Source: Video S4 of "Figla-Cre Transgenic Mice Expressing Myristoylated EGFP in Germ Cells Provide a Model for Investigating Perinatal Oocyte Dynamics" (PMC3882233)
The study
The authors made reporter mice in which germ cells and somatic cells carry different fluorescent colours, and they film newborn mouse ovaries in organ culture to study what happens to oocytes around birth.

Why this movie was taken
It shows a cultured ovary from a Figla null mouse, which lacks a germ-cell transcription factor and is known from earlier work to form no primordial follicles. Germ cells are green (EGFP in the cytoplasm and at the membrane, after Cre recombination); somatic cells are red (membrane-bound Tomato). Single panel, confocal, 20x objective. The methods give stacks of 9-11 images with 10 µm Z spacing, taken every 10-15 min; the printed clock runs from 0 to 900 min over 91 frames, so about 10 min per frame. Magenta and cyan arrowheads point to somatic cells chosen by the authors. Scale bar 50 µm.

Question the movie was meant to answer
How do individual somatic cells behave over time among the germ cells of a Figla null ovary, and how, if at all, do they interact with them?

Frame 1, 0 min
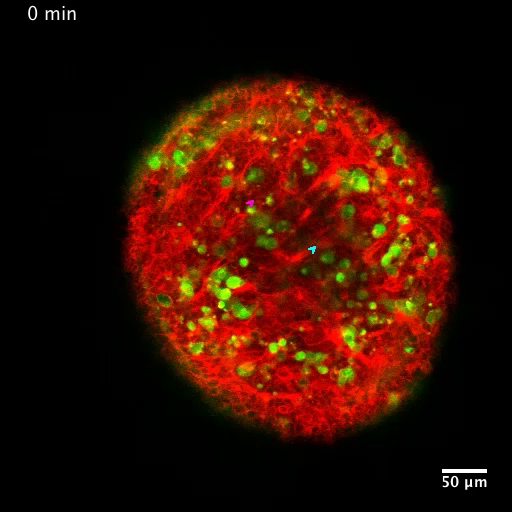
This is a newborn mouse ovary kept alive in culture, with germ cells marked by EGFP after Cre recombination and somatic cells outlined by membrane Tomato. Around birth, clusters of germ cells normally break apart, many oocytes die, and flat pregranulosa cells enclose each survivor as a primordial follicle. FIGLA, an oocyte transcription factor, is needed for that step. This ovary lacks it, so the movie asks what somatic cells do among oocytes they are known not to package: whether they stay put, wander, or make passing contacts.

At the start, the germ cells are unevenly spread through a dense somatic stroma, some single and others in tight groups that may be remnants of nests. Some are about 15 µm across, but many EGFP bodies are only 5–8 µm, probably shrunken or fragmenting oocytes, though grazing optical sections would also look small. Bodies carrying both markers could be oocytes retaining old Tomato, debris inside somatic cells, or overlap in depth. Elongated somatic cells thread between the germ cells, including strands near the cyan-marked position, while smaller rounded profiles crowd the ovary's edge. I see no convincing complete somatic ring around a single oocyte, but one frame cannot show whether these cells are moving.

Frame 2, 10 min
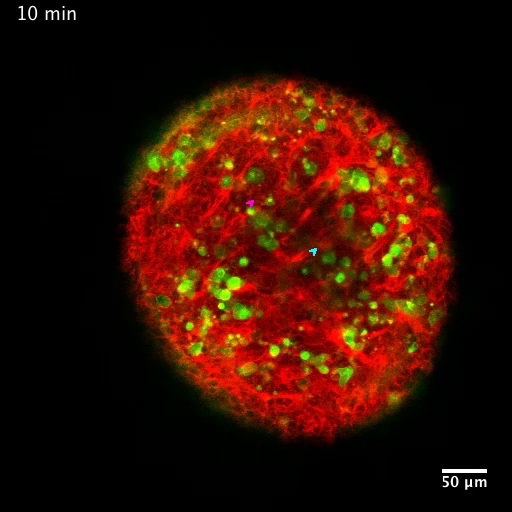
Over these ten minutes, most of the ovary holds its arrangement. The larger germ cells near its centre keep their neighbours, and the elongated somatic strands beside the cyan-marked position persist, so neither population is streaming through the tissue. The cyan mark shifts by only about 2-3 µm and the magenta one barely at all, too little to call either somatic cell migratory.

The clearest changes are among small EGFP bodies toward the lower margin. Two neighbours there go from roughly 11 to 16 µm apart, and one group at the side now appears as an irregular, elongated string. If these are shrunken oocytes or fragments, surrounding somatic cells may be pushing or carrying them, since debris lacks firm attachments. A slight change in depth could also swap which bodies are seen, and blurrier tissue would hide it. No oocyte gains a convincing somatic ring, and I cannot identify an engulfment or a new contact.

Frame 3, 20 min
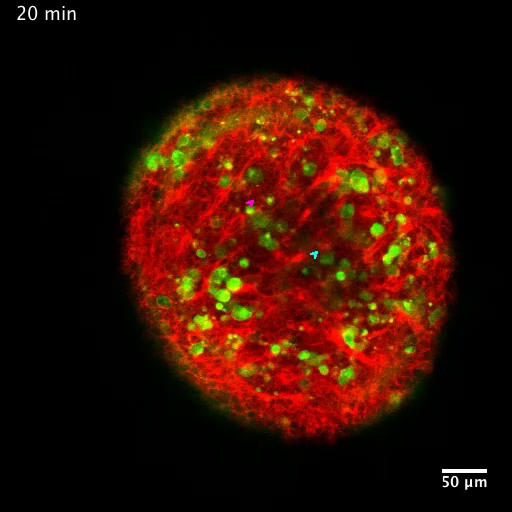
Some germ cells and EGFP fragments are changing shape and regrouping while the somatic framework around them largely holds. Near the ovary's edge, beside the tight cluster of large germ cells, a loose string of small bodies about 25 µm long becomes a brighter, compact clump that now nearly touches a formerly separate neighbour. Somatic cells may be squeezing dying oocytes or debris together, but material shifting into the focal plane could also brighten and reshape the group, and I see no somatic cell enclosing it.

Toward the lower margin, an angular germ cell with pointed corners becomes smoother and oval. It may have retracted protrusions or been released from pressure by its neighbours; one interval cannot separate these, or a change in depth. The large clustered germ cells keep their contacts.

The cyan mark advances about 4 µm, slightly more than before, while the magenta one stays put. The cyan-marked somatic cell may be starting to move, but sustained migration is not yet shown.

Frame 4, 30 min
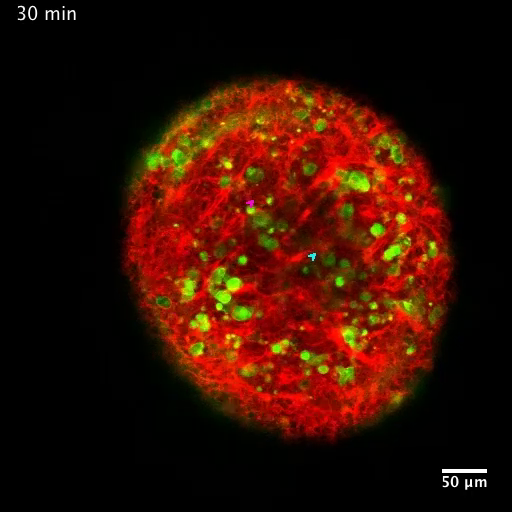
A small EGFP body in the ovary's central region is drifting against and away from a larger germ cell. At 20 min it lay on that cell's edge; now it sits about 7-8 µm off, in the gap before the next dim germ cells, almost where it was at the start, while the larger cell stays put. Because it was already a separate body at 0 min, this is not a fragment newly shed by that oocyte. It is more likely loose debris or a shrunken germ cell nudged to and fro, perhaps by a somatic cell too thin or dim to see. A change in depth is less likely to explain the sideways displacement, though it could have swapped one body for another.

The angular germ cell near the lower margin is pointed again, so its earlier rounding did not last. That weakens the idea that pressure on it had been released.

The cyan-marked position shifts another 3 µm or so, while the nearby elongated somatic strand and the magenta-marked position barely move. This could be slow local crawling, but it still shows no enclosure of an oocyte.

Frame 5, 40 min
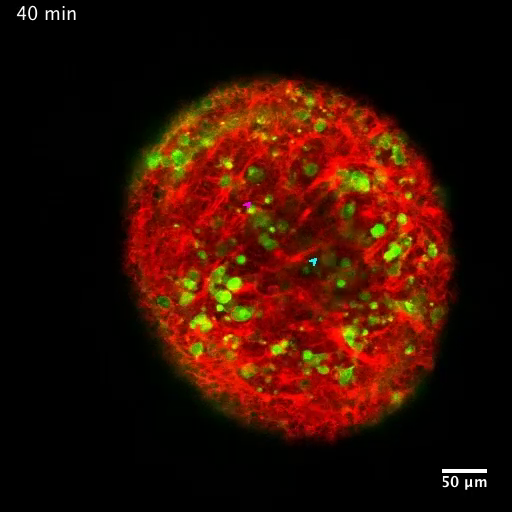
The germ cell near the lower margin keeps remodelling its outline: its boxy, several-cornered shape is now a wedge with one corner drawn out to a point. Repeated changes while it stays in place suggest active protrusion or local tugging by somatic neighbours, though shifting optical depth could contribute. Beside the large germ-cell cluster, an elongated EGFP mass separates into two rounded bodies of similar size, perhaps two germ cells parting or one dying cell dividing into pieces. The nearby clump that condensed by 20 min does not come apart: it stays compact and has now joined the neighbour it had almost touched, so that regrouping has lasted so far.

The magenta-marked somatic position now moves 4-5 µm and the cyan-marked one about 5-6 µm, its largest step so far, while most nearby germ cells shift less. This strengthens the case for slow crawling through a mostly stable tissue. The somatic strand beside the cyan mark looks longer and sharper, either extending or entering focus. The adjacent germ cell loses most of its EGFP signal, more likely through depth change or overlap than sudden death. I still see no lasting enclosure of an oocyte.

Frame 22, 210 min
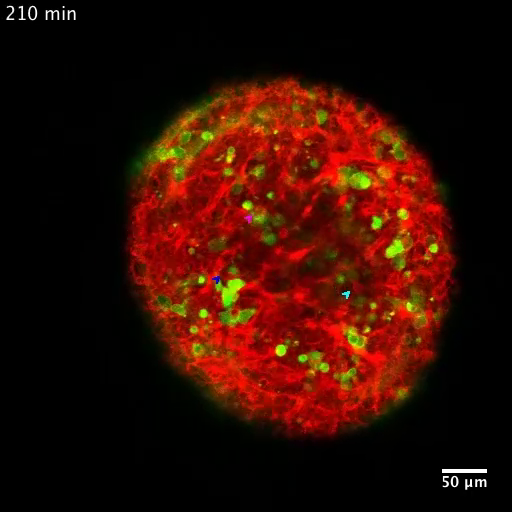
Somatic cells can now be called motile within a mostly stationary stroma. The cyan-marked position ends about 50 µm from where it was at 40 min, a net rate near 18 µm/h, while the bright elongated strand it started beside has stayed put, so that strand is probably not the travelling cell. The magenta-marked cell doubles back: it goes about 25 µm along a small germ-cell group by 90 min, returns to the group's far end by 150 min, and finishes only about 15 µm from its start. A third somatic cell, marked from 110 min, crosses open stroma to the large germ-cell cluster at about 35 µm/h, reaches it by 170 min, then passes along or over its edge for another 23 µm without visibly enclosing an oocyte. These paths fit crawling past germ cells with transient contacts and reversals, although the arrowheads are the authors' tracks and the cell bodies are hard to resolve.

The clustered germ cells have also become irregular and pressed together, their borders hard to distinguish; close packing or overlap in depth is likelier than fusion. Fewer small EGFP bodies remain between the cluster and the nearest margin, possibly cleared by somatic cells, or displaced out of the optical plane.

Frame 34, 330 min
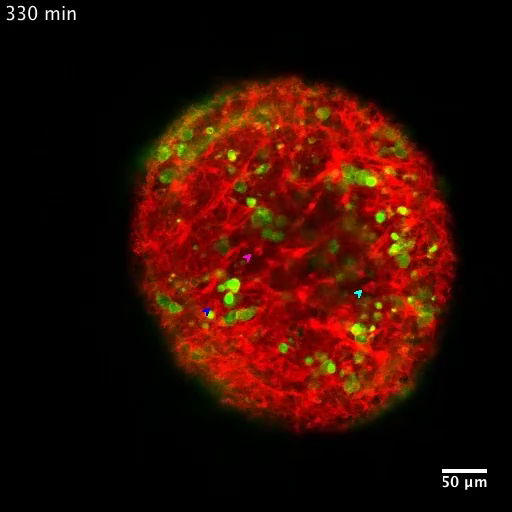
The marked somatic cells crawl in bouts, and one moves from one germ-cell site to another. The third cell rests against the large germ-cell cluster until about 260 min, then leaves, covering about 31 µm between 270 and 310 min, and ends against a small, rounded EGFP body near the margin. That body already carried both markers before the cell arrived, and its mix does not change on contact, so it was probably a dying oocyte or older debris, and its Tomato is no evidence that this cell is engulfing it. The magenta-marked cell leaves the small germ-cell group it had skirted and travels about 43 µm into the stroma beyond (roughly 21 µm/h), while that group stays put. The cyan-marked cell is almost where it was until about 300 min, then moves some 13 µm. None of the three has enclosed an oocyte, consistent with failed follicle assembly.

Near the upper margin, a filled EGFP body about 11 µm across becomes a smaller, hollow ring with both markers by about 300 min, as a dying germ cell or its corpse inside a somatic cell might. Toward the lower margin, a bright germ cell shrinks and dims from about 12 to 9 µm after 310 min, perhaps dying or drifting out of focus. The clustered germ cells now show distinct rounded outlines, supporting packing rather than fusion.

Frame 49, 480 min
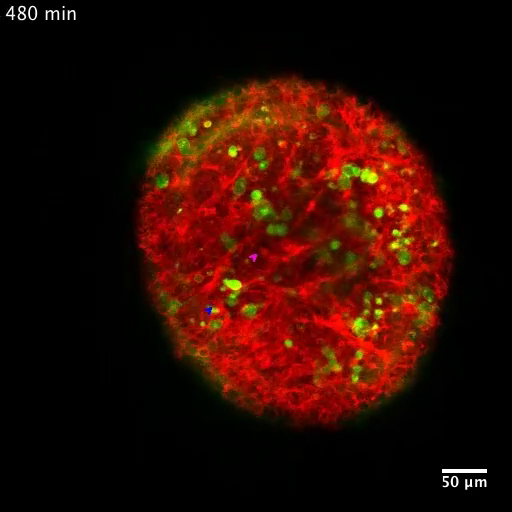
The magenta-marked somatic cell makes a transient visit to a germ cell while other germ cells break down. It crawls about 16 µm to the edge of a dim germ cell, stays against it from about 360 to 400 min, then turns back and ends 22 µm away in the stroma, near where it began. The dim germ cell remains and gains no somatic ring. The cyan-marked cell also reverses, returning about 12 µm by 370 min; its mark is absent after 400 min, so its fate is unknown.

In the large cluster, the lower germ cell is rounded until about 360 min, buds by 400 min and becomes a dim, lobed remnant by 480 min. Its upper neighbour splits into unequal bodies but stays bright, arguing against general focus loss and favouring fragmentation, though a local depth change remains possible. Near the opposite margin, a bulky EGFP group is now mostly separate 5-7 µm bodies around one larger cell, also consistent with oocyte death.

The third marked somatic cell shifts from one side of the small dual-marker body to the other but stays close to it. After 450 min that body becomes irregular and relatively richer in Tomato. This looks like a prolonged association, perhaps with the somatic cell engulfing debris, but no enclosing membrane is resolved. No primordial follicle has formed.

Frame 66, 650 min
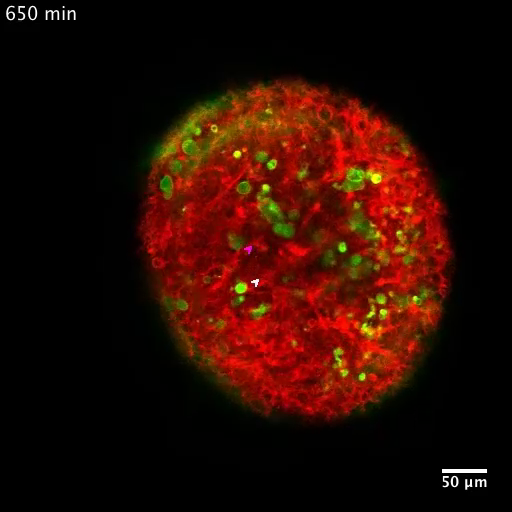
A fourth somatic cell is crawling steadily toward a bright oocyte while other germ cells keep eroding, and the two populations are not combining into follicles. Marked from 490 min, this cell covers about 48 µm by 650 min (roughly 18 µm/h), cutting its distance from the oocyte's centre from about 65 to 17 µm. So consistent an approach could be guided by the oocyte or its debris, but one path through open stroma cannot show attraction. The magenta-marked cell lingers until 620 min, then moves about 15 µm in half an hour, back toward the dim germ cell it had touched earlier, without reaching it.

The bright oocyte was lobed at 480 min and is now compact and round, about 12 µm across, with small pieces beside it, perhaps because it shed or lost contact with a fragment. The dual-marker body beside the third marked cell fades to a trace by 490-500 min while that cell is still there and two neighbouring EGFP bodies remain visible. Local breakdown or somatic clearance is therefore likelier than a general depth shift, though uptake is not seen. The third mark itself is absent after 530 min. Near the opposite margin, a larger EGFP cell has given way to a chain of small bodies, probably continued fragmentation. Other oocytes keep intact EGFP-lined membranes, so death is patchy.

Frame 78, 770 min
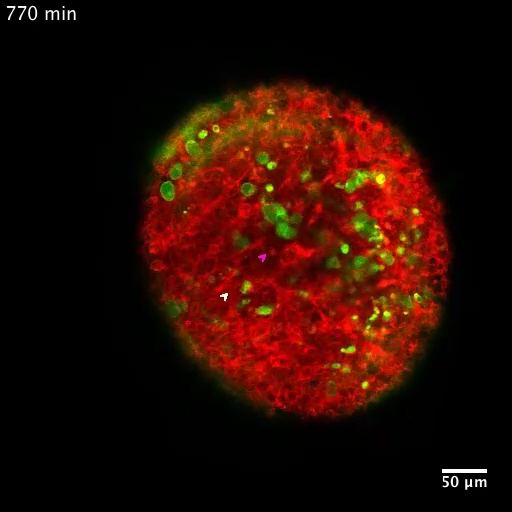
The fourth marked somatic cell makes a passing contact: it reaches the bright oocyte at about 670 min, lies over or under it at 700-710 min, sits against its far side from 720 to 750 min, then crawls away to roughly 25 µm off. The oocyte stays compact and round through the first hour of that contact, then becomes irregular at 740 min and small, uneven pieces by 770 min, while nearby germ cells stay sharp, so fragmentation is likelier than general focus loss. The somatic cell may have disturbed or nibbled a dying oocyte, but the timing alone cannot show that, and I see no EGFP leaving with it.

The magenta-marked cell turns round again and is now about 15 µm farther from the dim germ cell, so its second approach did not become a second contact. Near the lower margin, two bodies of the chain shrink and dim after 740 min, probably through breakdown or clearance, though depth could contribute. The paired germ cells near the ovary's centre and the oval peripheral oocytes persist, so loss remains patchy. Somatic cells still visit without enclosing an oocyte.

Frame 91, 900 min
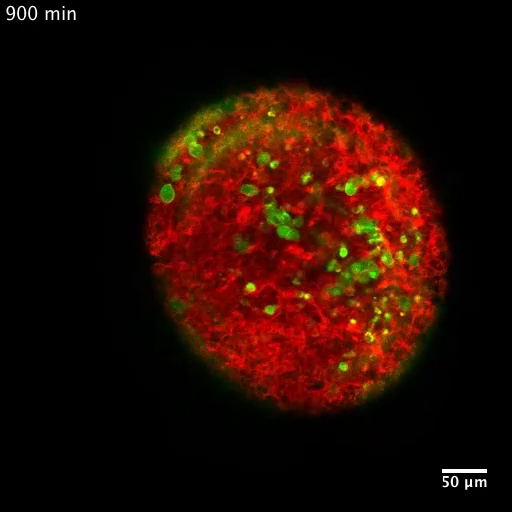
The fourth marked somatic cell keeps crawling away from the germ-cell fragments it visited, ending about 30 µm nearer the ovary's edge at 860 min (about 20 µm/h), then pausing until its mark disappears after 870 min. Its encounter was therefore transient. The magenta mark stays put until 830 min and is then gone, leaving that cell's fate unknown.

Behind them, one fragment rounds up while the small piece beside it fades, probably through breakdown or clearance. Near the lower margin, several small bodies dim or vanish, and a hollow, ring-like body carrying both markers takes shape by about 850 min and persists. It could be debris inside a somatic cell, but a dying oocyte retaining Tomato would look similar.

The upper central germ cell becomes patchy, as does one peripheral oocyte, while its oval neighbour stays intact. Other germ cells look larger or clearer, probably from a depth shift, so visible losses need caution. Through 900 min, I see somatic cells moving past oocytes, but no convincing primordial follicle.

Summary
In a newborn ovary, somatic pregranulosa cells normally enclose surviving oocytes as primordial follicles. Without FIGLA, primordial follicles do not form and germ cells are lost within days [PMC1906760]. In this Figla null ovary the somatic cells crawled, but I saw no follicle form. For the first 40 min germ cells largely kept their neighbours, while marked somatic cells shifted only a few micrometres per frame. The four marked cells then alternated between lingering, reversing and moving, at about 18-21 µm/h over long stretches and faster in short bouts, within a somatic framework that moved much less.

Some germ cells changed shape in place early on. The area of bright EGFP roughly halved by about 500 min and changed little afterwards, so much of the visible loss came in the first half, although bleaching and depth contribute. A bright EGFP body near the upper margin became a hollow, dual-marker ring by 300 min; cells in the large cluster were budding by 400 min and in pieces by 480 min. A fourth somatic cell touched a bright oocyte from about 670 to 750 min, and that oocyte broke up from 740 min. Central groups and some peripheral, membrane-lined oocytes remained at 900 min, so loss was uneven.

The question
The movie answers this partly. Individual somatic cells move in bouts among germ cells, pause beside some and leave without enclosing them. Three encounters show it: the magenta-marked cell stays by a dim, persisting germ cell at 360-400 min and turns back; the third cell leaves the large cluster and stays near a dual-marker body from about 330 min until that body fades at 490-500 min; the fourth approaches an oocyte over about 48 µm from 490 to 650 min, touches it and departs. The longest moves are the cyan-marked cell's at 40-210 min, the third's at 110-170 and 270-310 min, the magenta-marked cell's at 210-330 min and the fourth's at 490-650 min. Contact is therefore possible without FIGLA, while stable enclosure was not seen. The body beside the third cell carried both markers before that cell arrived, so Tomato in it is not evidence of engulfment. The movie cannot establish signalling, engulfment or whether somatic cells cause oocyte death. The paper's normal day 2-3.5 culture stays packed with rounded, membrane-lined oocytes, but it differs in age and cell density. With four selected cells and sparse depth sampling, their behaviour cannot be attributed to FIGLA loss.

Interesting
Much of the germ-cell loss may precede this movie. Another movie from the paper matches this field and its germ cells from about 730 min earlier, although its listing calls the ovary normal; the listed labels may be exchanged. Its bright EGFP area falls by about 60% in those first 700 min. Confidence that it is the same ovary is high; that the fall is all cell death is low. Confirming the genotype and counting germ cells in fixed, sectioned ovaries at both times would test this.

The imaged section shrinks by roughly 8-9% in width and height, about two thirds of it by 500 min, with a further step after 800 min. This could be tissue contraction or compaction as cells die; confidence is moderate, because tilt or sinking could mimic it. Long somatic strands also give way to a shorter, more granular texture, through remodelling, culture stress or a new optical plane. Whole-volume imaging with and without myosin inhibition, and unimaged cultures stained for actin and cleaved caspase-3, would separate these.

The hollow dual-marker body near the upper margin began as a filled EGFP body, hollowed at about 260-300 min and persisted to 900 min. It may be an oocyte corpse held inside a somatic cell; confidence is low, since retained Tomato in a dying oocyte is possible. Finer Z spacing, a lysosome marker and blocking phagocytosis would distinguish these.

